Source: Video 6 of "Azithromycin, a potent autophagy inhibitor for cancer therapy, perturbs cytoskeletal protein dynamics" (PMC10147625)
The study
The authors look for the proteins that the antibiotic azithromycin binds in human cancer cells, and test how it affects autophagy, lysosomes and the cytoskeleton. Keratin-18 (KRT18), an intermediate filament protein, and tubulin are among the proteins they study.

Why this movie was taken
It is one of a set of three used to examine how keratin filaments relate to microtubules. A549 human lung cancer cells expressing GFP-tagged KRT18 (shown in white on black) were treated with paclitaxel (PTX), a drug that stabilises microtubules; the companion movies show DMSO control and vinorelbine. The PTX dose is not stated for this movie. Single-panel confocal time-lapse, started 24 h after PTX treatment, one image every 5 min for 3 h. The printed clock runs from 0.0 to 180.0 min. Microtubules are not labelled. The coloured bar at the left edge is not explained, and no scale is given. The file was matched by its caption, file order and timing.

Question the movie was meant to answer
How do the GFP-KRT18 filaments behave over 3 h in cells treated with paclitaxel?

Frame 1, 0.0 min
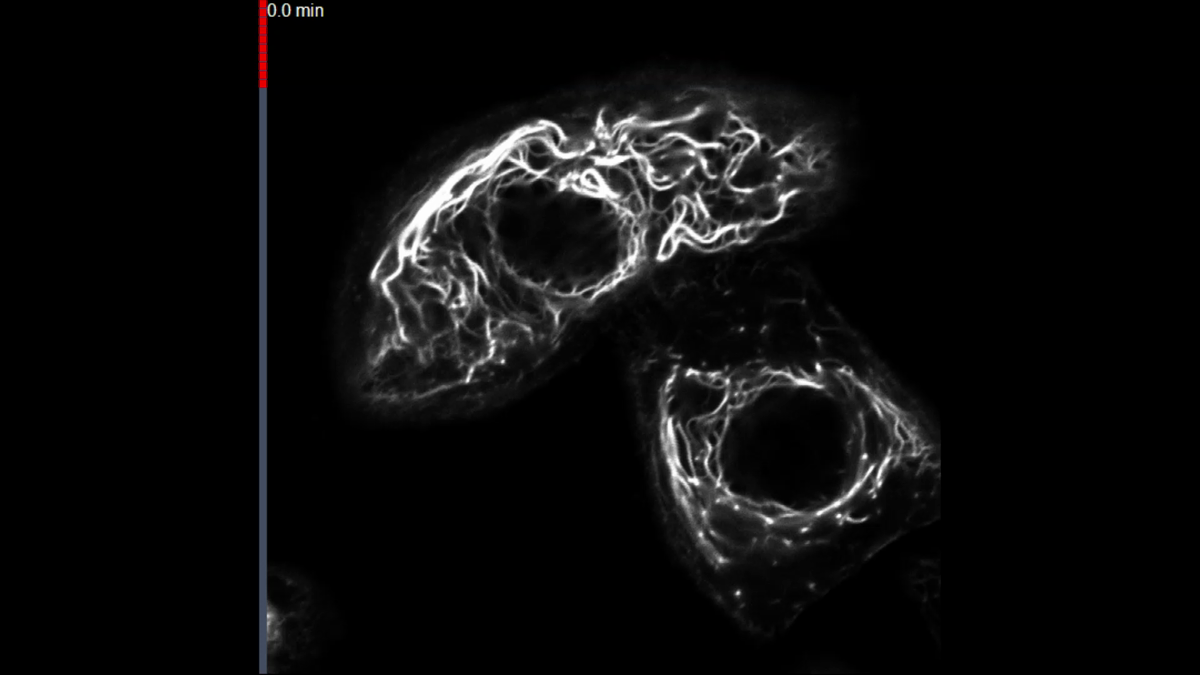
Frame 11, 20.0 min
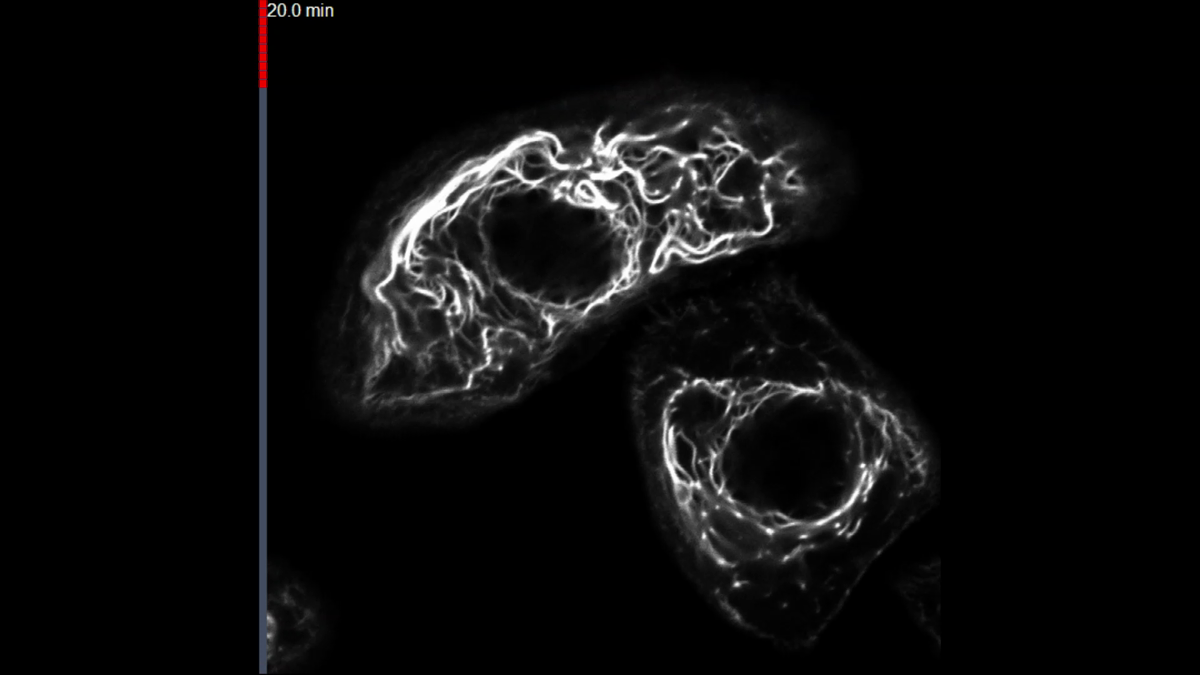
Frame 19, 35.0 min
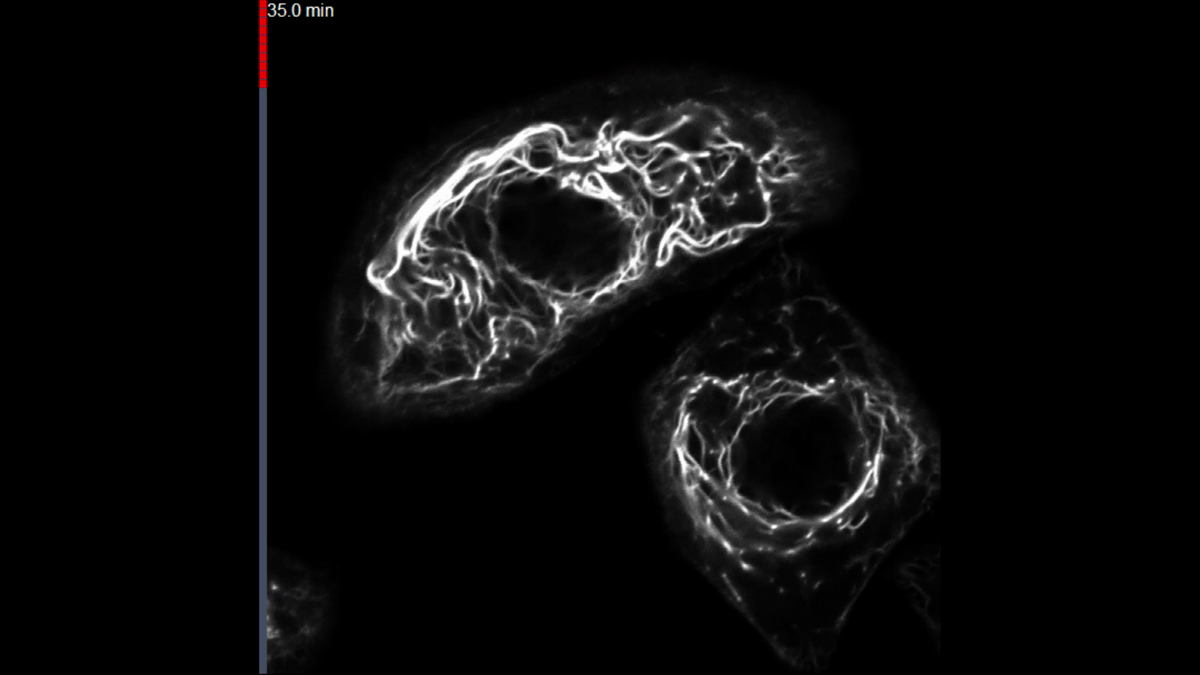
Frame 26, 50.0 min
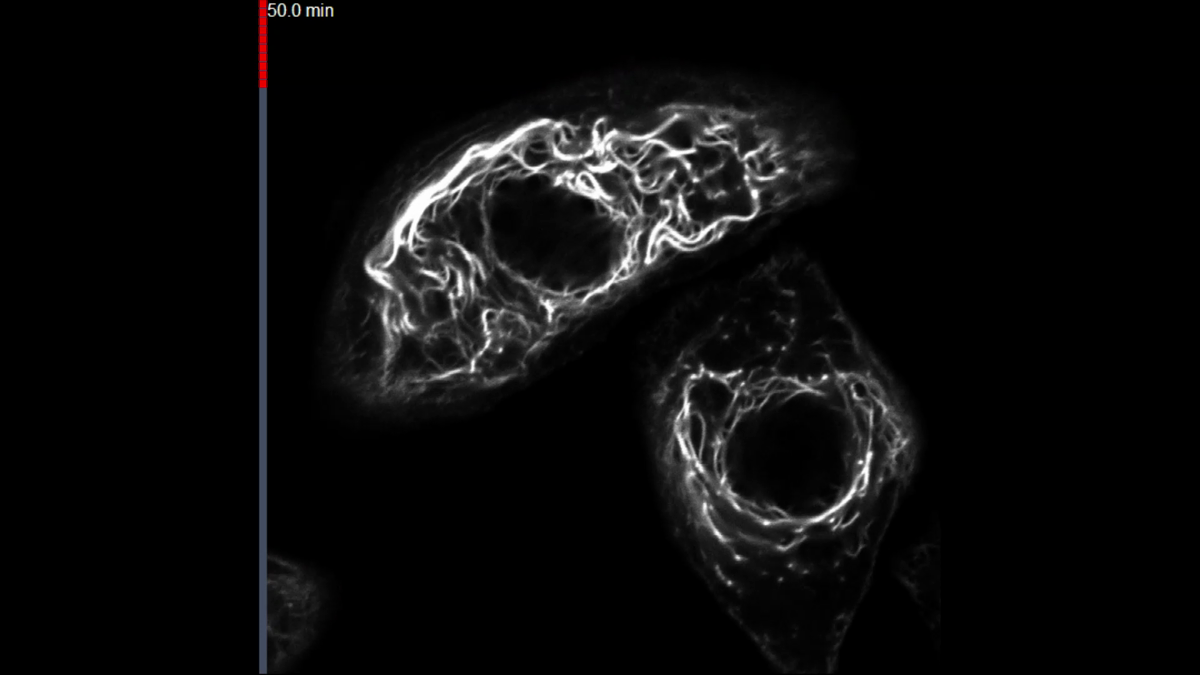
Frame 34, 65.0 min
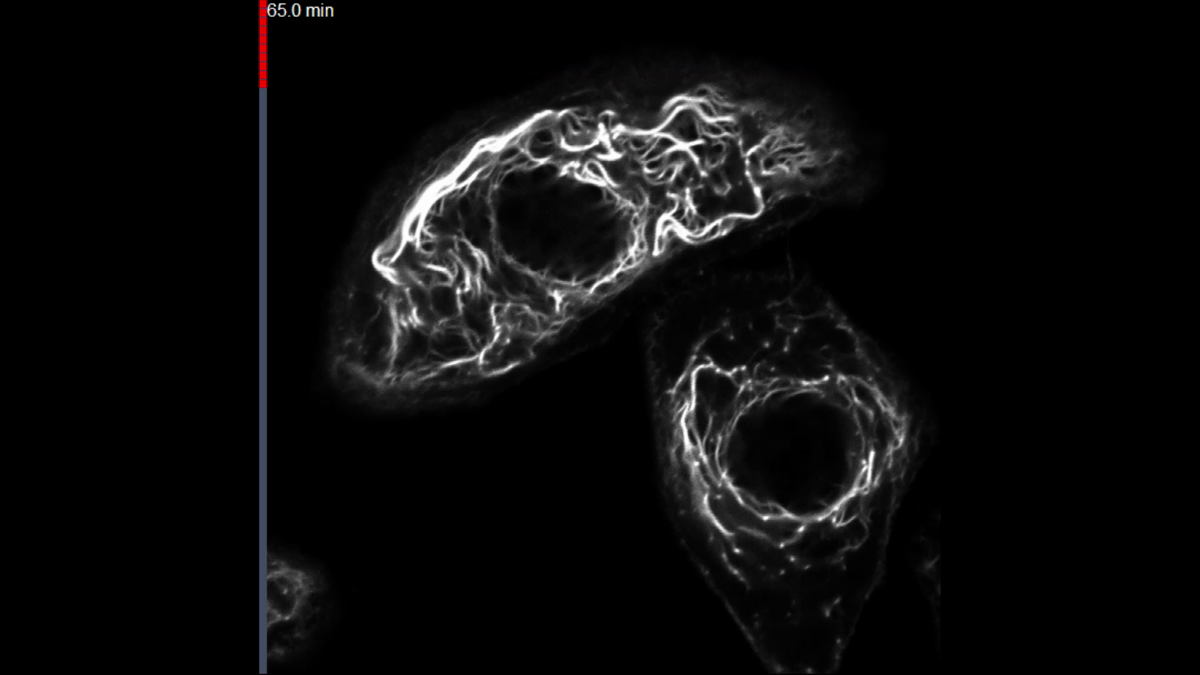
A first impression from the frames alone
Keratin rearranges slowly under paclitaxel, at a pace like vinorelbine although the two drugs act oppositely on microtubules. Seen: the flank cable, nuclear cages and many loops can be followed for 3 h, and even fine threads take 5-15 min to change. The earlier patch-matching comparison in the summary gave higher similarity over time here than in the DMSO fields, and close to vinorelbine. Known: paclitaxel stabilises microtubules and vinorelbine opposes their assembly, yet both suppress microtubule dynamics. Inference: keratin motion may need dynamic microtubules, or microtubule tracks in their normal layout, and not merely the presence of polymer. Drug stress, cell spreading, network density and the single field are strong alternatives.

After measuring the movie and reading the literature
Keratin moves less under paclitaxel, as already reported
In one field of two lung cancer cells given the microtubule-stabilising drug paclitaxel, keratin filaments kept their layout longer over minutes than in the one untreated cell filmed at the same time point, roughly as in two cells given the opposite-acting drug vinorelbine; the authors already report both effects, and the cause is untested.

What cannot be tested comes first: microtubules are unlabelled, dosing is chronic, and each 24 h condition has one field. No cause can be assigned.

Keratin filaments in epithelial cells are continually bent, carried and rebuilt, with actin and microtubules contributing. The question was whether paclitaxel, which preserves microtubule polymer, slows this as much as vinorelbine, which removes it.

The basic observation stands in a narrow form. With repeated frames removed and field jitter of 3-4 px handled by patch matching, 4 of 4 drug cells kept their keratin pattern better over 5 min than the one 24 h DMSO cell: 0.95 and 0.88 under paclitaxel, 0.93 and 0.96 under vinorelbine, 0.75 in DMSO. Gain, contrast and texture scale do not explain this gap. Against eight 12 h DMSO windows from four fields, 3 of 4 drug cells are clearly higher; the lower paclitaxel cell is level with the best window (0.88 against 0.87).

Several measurements go the other way. In faint patches, paclitaxel and the upper vinorelbine cell overlap the most stable DMSO window. By 60 min the upper vinorelbine cell is near DMSO (0.54 against 0.50), and cells within a drug differ as much as the drugs, so equal pace is not shown. Raw displacement, dominated by jitter, shows no slowing against 12 h DMSO. Fine threads in the lower paclitaxel cell change layout within 5 min, so the whole network is not slow; the same bright-to-faint gradient exists in DMSO.

The inference that keratin needs dynamic microtubules is undecided. Azithromycin, which did not alter tubulin polymerisation in SW13 cells, also gives stable keratin late in its movie (0.89-0.94, 4 of 4 fields), less so early. It binds tubulin and keratin, so it is an imperfect control. Fig. S4A shows thick keratin bundles with both drugs despite opposite tubulin patterns. I favour, at about 45%, a chronic bundled-network and compact-cell state; rearranged tracks, lost dynamics and field choice remain open.

The paper already reports the finding: captions say PTX and VNR each suppress GFP-KRT18 movement, and the text says tubulin inhibitors disrupted KRT18 dynamics after stating the drugs' opposite actions. Microtubule- and actin-based keratin transport is background; nocodazole work in keratinocytes differs in cells and timing. What is new here is a modest measurement on two paclitaxel cells.

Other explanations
(a) Keratin motion needs dynamic microtubules (the first reader's inference). For: both drugs are known to suppress dynamics, and 4 of 4 cells are slower. Against: AZM also slows keratin without altered polymerisation, although its effect on microtubule dynamics was not measured; some fine keratin still moves under PTX, although faint areas of VNR lower do not move more (0.93, 1.1 px, n=18 patches). Microtubules unlabelled, dosing chronic. About 15%.
(b) Rearranged or missing tracks, or lost motor transport, rather than dynamics. For: bundled under PTX, absent under VNR; assembled keratin is described as moving along microtubules and actin by motors. Against: no track or motor data. About 18%.
(c) Field choice or cell-to-cell variation. For: one field per condition; one DMSO cell at 24 h, large, spreading and losing a neighbour contact; lower PTX cell level with the best DMSO window; faint bins overlap; VNR upper near DMSO at 60 min. Against: 3 of 4 drug cells exceed all DMSO windows at 5 min. About 20%.
(d) Display or matching artefact: gain, contrast, texture scale, jitter and halves do not explain the gap to 24 h DMSO. Focus and noise not tested; magnification of the 12 h movies is uncertain (1.25x further enlargement judged by eye from nuclei). About 2%.

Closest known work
Nearest: PMC10147625 (the source; opened): the same slowing by both drugs from the same movies. Left as new: only a modest measurement, the difference between the two PTX cells, and moving fine threads.
PMC7924876 (opened in part): nocodazole and latrunculin B in HaCaT; nocodazole alone gave no detectable keratin retraction or bundling. Other cells, acute depolymerisation; no paclitaxel in passages read.
PMC4379186 (opened in part): keratin model citing motor transport of keratin along microtubules and actin; cites Woll 2005 and Yoon 2001, not opened. No paclitaxel in passages seen.
PMC12989643 (opened in part): vimentin review; movement depends on microtubules, kinesin-1 and dynein. A sentence beginning 'the movement of VIFs does not depend on microtubule' was cut off, so it is a lead only. Different filament.
PMC4805305, PMC7067805, PMC12193469: not opened (openings only).
Paclitaxel-keratin searches found nothing closer; a limited search.

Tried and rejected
Saturation (gain), contrast, texture scale, field jitter, duplicated frames and drift between halves do not explain the PTX-DMSO 24 h gap. Zero-shift correlation and raw displacement rejected as measures because jitter dominates: raw displacement alone would not show PTX slower than 12 h DMSO (5.4 px against 3.2-4.0 px at 5 min). An idea that fine keratin is specifically exempt from slowing was dropped: DMSO has the same bright-faint gradient and VNR lower lacks it. Not run: focus drift, added-noise simulation, radial keratin flow, shape-matched cells. Checks failed technically and gave no data.

